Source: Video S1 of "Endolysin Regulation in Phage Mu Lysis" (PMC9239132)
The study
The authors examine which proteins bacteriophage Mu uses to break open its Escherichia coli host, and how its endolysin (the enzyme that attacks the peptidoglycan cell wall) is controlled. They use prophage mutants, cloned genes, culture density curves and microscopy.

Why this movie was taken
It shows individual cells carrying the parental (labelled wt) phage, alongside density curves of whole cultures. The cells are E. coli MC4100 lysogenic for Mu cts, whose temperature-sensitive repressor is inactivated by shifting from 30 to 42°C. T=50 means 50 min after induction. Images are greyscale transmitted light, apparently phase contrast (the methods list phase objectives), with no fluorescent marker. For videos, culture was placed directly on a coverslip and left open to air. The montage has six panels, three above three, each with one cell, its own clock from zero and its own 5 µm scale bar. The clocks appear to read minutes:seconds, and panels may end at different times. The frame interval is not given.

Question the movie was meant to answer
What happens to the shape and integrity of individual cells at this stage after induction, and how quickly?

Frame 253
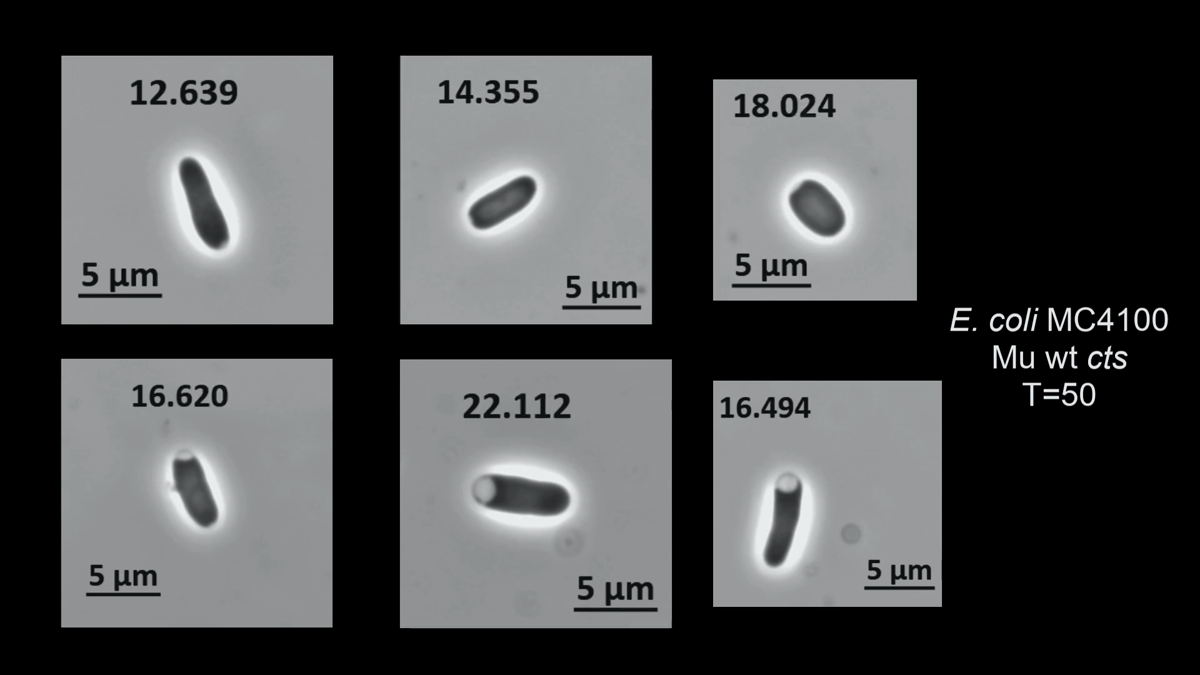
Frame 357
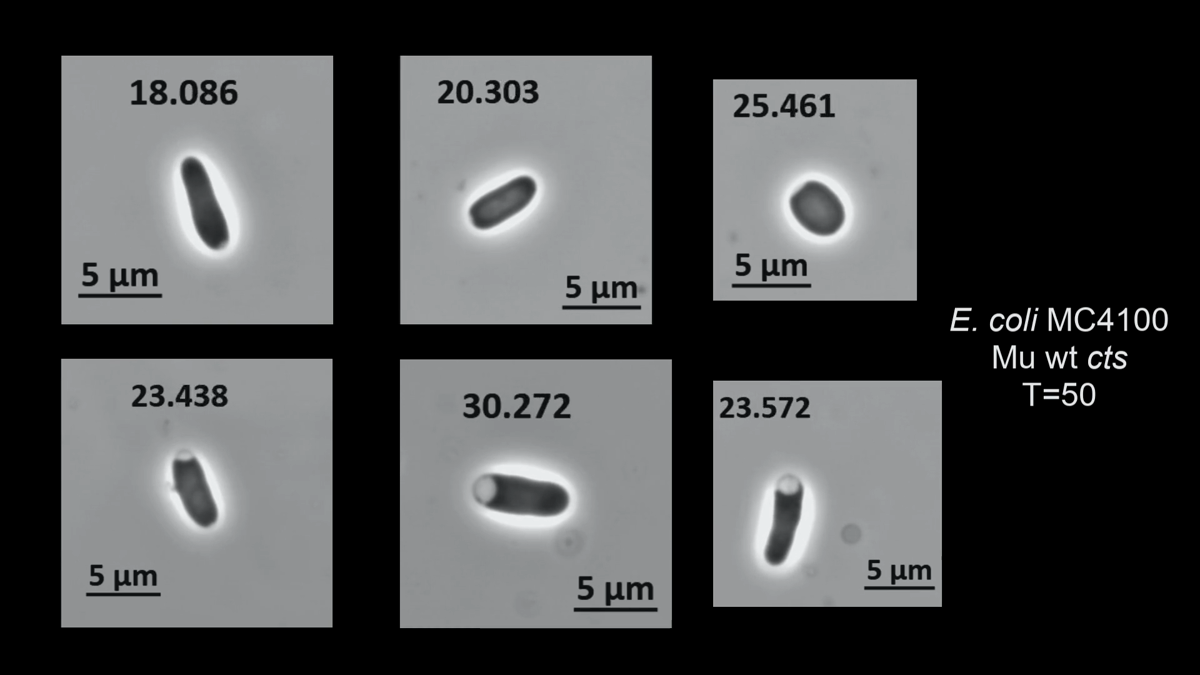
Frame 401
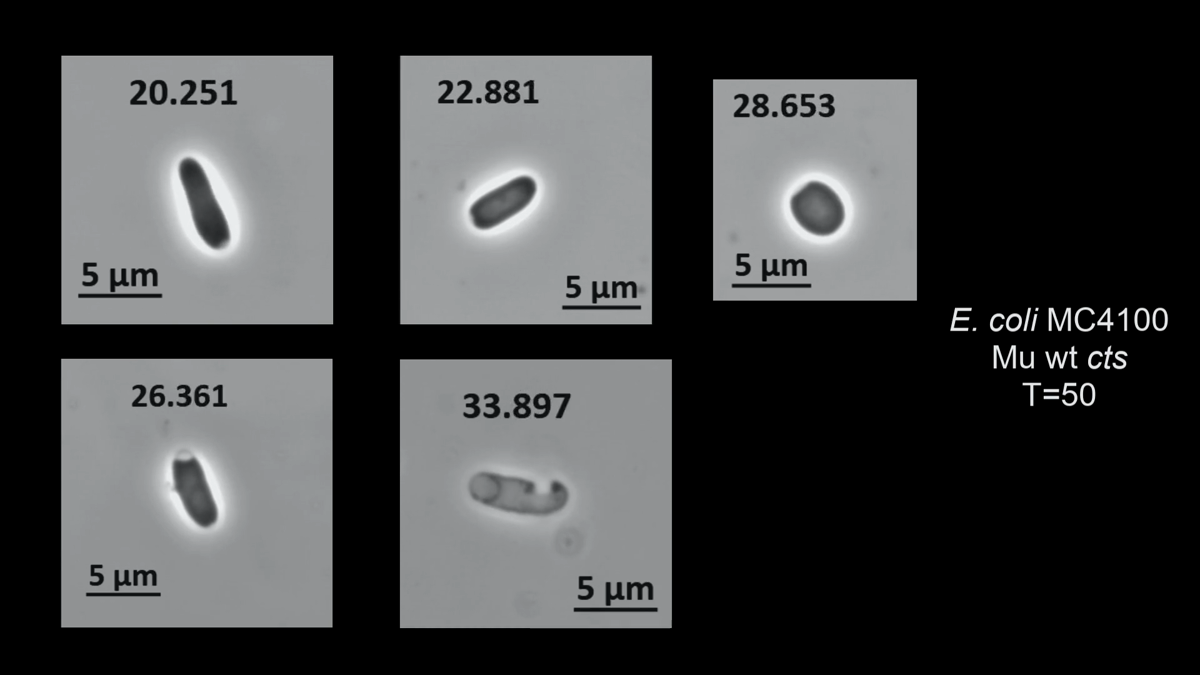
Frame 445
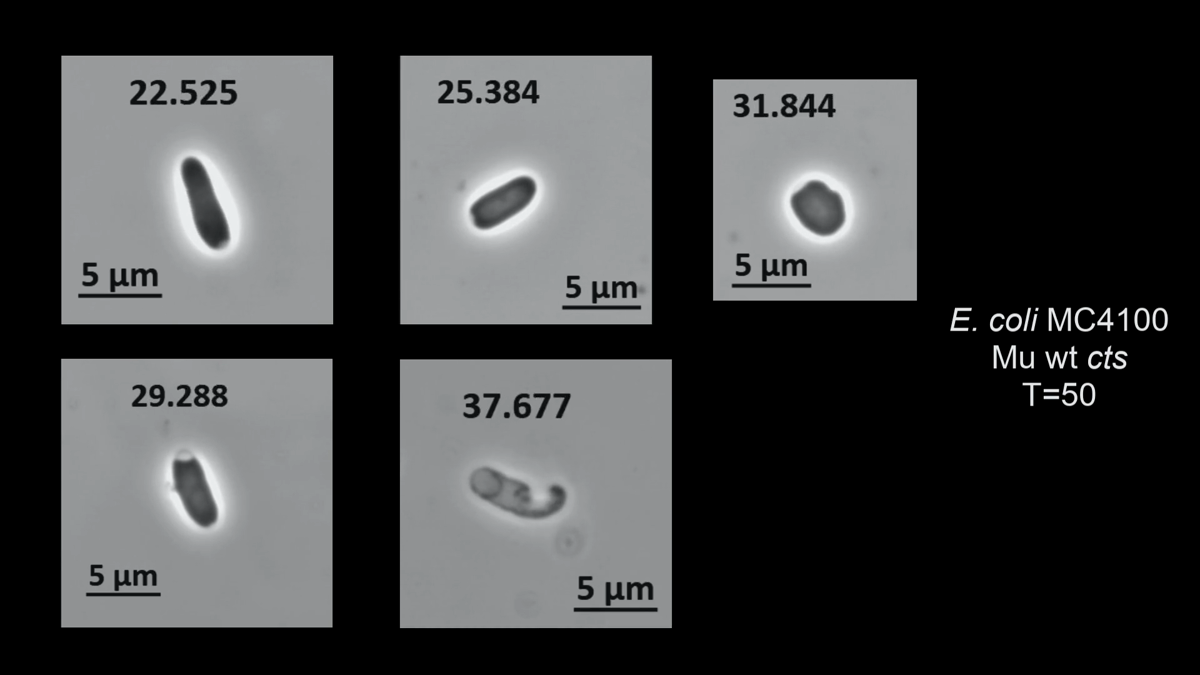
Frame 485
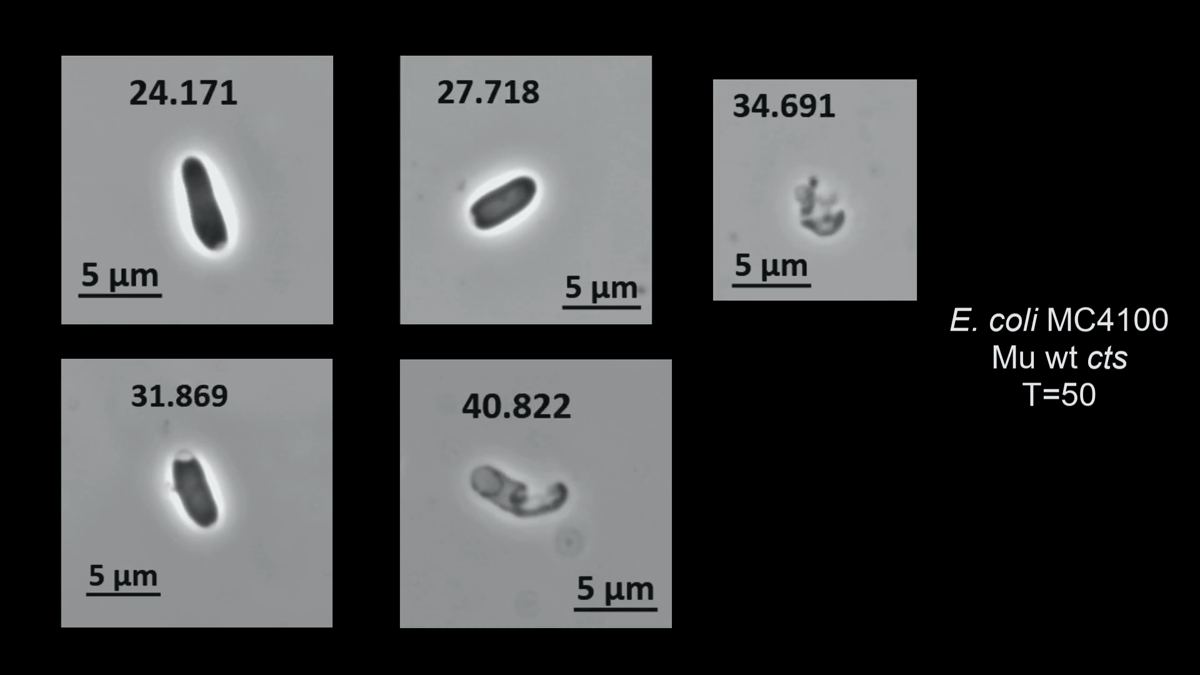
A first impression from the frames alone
A polar compartment forms and enlarges while the dense body shortens. Seen: the upper left cell begins as an apparently full dense rod, gains a tiny pale notch at one pole, and this becomes a large round compartment by frame 1822 as the body becomes shorter and stouter. The lower right compartment also grows slightly while its body contracts. Inference: a rod that becomes rounder at nearly constant volume needs less surface, so excess outer membrane could collect at a pole as a fluid-filled bleb. Peptidoglycan fragments freed by gp22 might also raise periplasmic osmotic pressure and draw in water. Either would make the compartment a product of wall digestion and not of simple plasmolysis. Drying on the open coverslip remains an alternative.

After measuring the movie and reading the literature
Dying Mu-infected cell grows a clear polar pocket
In one well-measured cell of six, a clear pocket opens at one end and grows to over a square micrometre in about 90 seconds while the dense contents shorten and widen before the phage-infected bacterium bursts; the other five show a similar but smaller, static or already formed clear area.

Tests the cause would need (uninduced heated cells, 22::cam or 25::cam cells, a sealed chamber, a periplasm marker) do not exist in this material. What follows is a measured observation with an inferred explanation.

When phage Mu ends its cycle, its endolysin gp22 attacks the wall and rod-shaped hosts become stouter, then burst. The paper sums up this movie as slight rounding before explosive lysis. The first reader noticed a pale compartment growing at one pole, and it is real. In the upper left cell a notch appears at a full pole, passes 0.1 um2 at about 24 s and reaches about 1.1 um2 before lysis at about 92 s, while the dense body goes from 5.7 to 4.0 um and widens. All six cells have a pale cap or facet at one pole, but only two form it on camera and only one shows large measured growth. The lower right cell's body shortens clearly; growth of its pocket is small and the measurement noisy.

The surface idea holds in one of three cells measured. The upper left outline keeps its area within about 3% while enclosing about 13% more volume, which lies in the pocket. The upper middle and upper right outlines instead gain about 10% area, and their bodies swell by 39% and 29% with little pocket. The pocket also passes its threshold before the upper left cell shortens, so rounding may not open it. It opens inward, so it is not an outward bleb. A round boundary remains after the burst in five of six cells, lasting to the end only in the upper left.

The likeliest reading is an enlarged periplasm at one pole. Drying is less likely, since two bodies swell well beyond method error, but it is not excluded; the other body-volume changes (5 to 8%) are near that error. Fig 2A shows one clear crescent cell and one with a paler sector at 45 min in a gp22 plus gp25 construct lacking o-spanin, none at 20 or 60 min, in snapshots that Methods place under a coverslip. The structure is thus partly in the paper, undescribed.

The kind of event is known: lambda lysogens show polar plasmolysis-like bays with holin rafts, and V. cholerae losing its wall grows crescent periplasm. What is left as new is one growth curve, with similar caps in five more cells, in a phage reported to lack a holin. If these are the same structure, holin rafts are not required; that remains untested.

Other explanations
1. Plasmolysis from drying on the open coverslip (about 18%).
For: exposed drop; upper left and lower right bodies lose about 7%, near method error.
Against: upper middle and upper right bodies gain 39% and 29%, clearly beyond error; the upper left outline enlarges; pocket in one clear Fig 2A snapshot. Not tested by a sealed control.

2. Cytoplasmic solute loss through a leaking inner membrane before lysis (about 14%).
For: the upper left pocket starts before shape change; lambda cells show polar bays when holin rafts form.
Against: Mu is reported to lack a holin; at least 2 of 6 bodies swell. Leak from SAR endolysin release or spanins is not excluded.

3. Spare outer membrane collecting as an outward bleb, the first reader's version (about 5%).
Against: the space opens inward; body surface rises in two cells. For: upper left body surface falls 25.6 to 21.5 um2 at near-constant outline area.

4. Optical effect of tilt, focus or halo (about 3%).
Against: a bounded disc outlives the upper left body.

Peptidoglycan-fragment osmosis is compatible with the main explanation but untested.

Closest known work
NEAREST: PMC10865782 (opened; lambda holin).
Same: phase-light spots resembling plasmolysis bays, mostly with polar rafts, in the minutes before lysis of an induced E. coli lysogen; vesicles after lysis.
Differs: spots accompany holin rafts (33 of 46 raft-forming cells) and are read as inner membrane invagination. Left as new: a measured growth curve in 1 Mu cell, with similar caps in the other 5, in a phage reported to lack a holin.

PMC10602287 (opened; V. cholerae spheroplasts). Same: rod-to-sphere change with one bleb and a growing crescent periplasm, shown with fluorescent compartments. Differs: no phage, no burst.

PMC7991099 (opened): vast periplasmic space in wall-inhibited E. coli over hours.

PMC8289217 (opened): rod-to-sphere change and occasional inner/outer membrane separation before T4 or T7 lysis; not measured in the passages read.

PMC12642591 (opened): phage N4 rods contract from the poles before bursting; no pocket in the passages read.

PMC8372035 (opened): outward beta-lactam bulges.

All were read by passage, not in full; the lambda and T4/T7 movies were not viewed.

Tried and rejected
- Body surface lost equals pocket surface gained: compatible in 1 cell (upper left, body S 25.6 to 21.5 um2 at near-constant outline area); fails in upper middle and upper right, where body and outline gain about 10%.
- Rounding at constant envelope area as a general rule: 1 of 3 cells, dropped as general.
- Rounding precedes the pocket: the threshold onsets run the other way in the upper left cell (24, 40, 58 s).
- Outline threshold 205: leaks at the end of the upper left panel.
- Circle fits: lower middle and lower right inconsistent (0.71-1.83 um), not used; upper left 1.59-1.75 um before and after lysis with low scores (0.32-0.47).
- Moment-based body length in the lower middle panel has a segmentation step near frame 175; the axial profile was used.
- Searches for Mu single-cell lysis and for bays before lysis found no other Mu report; abstracts and open papers only.

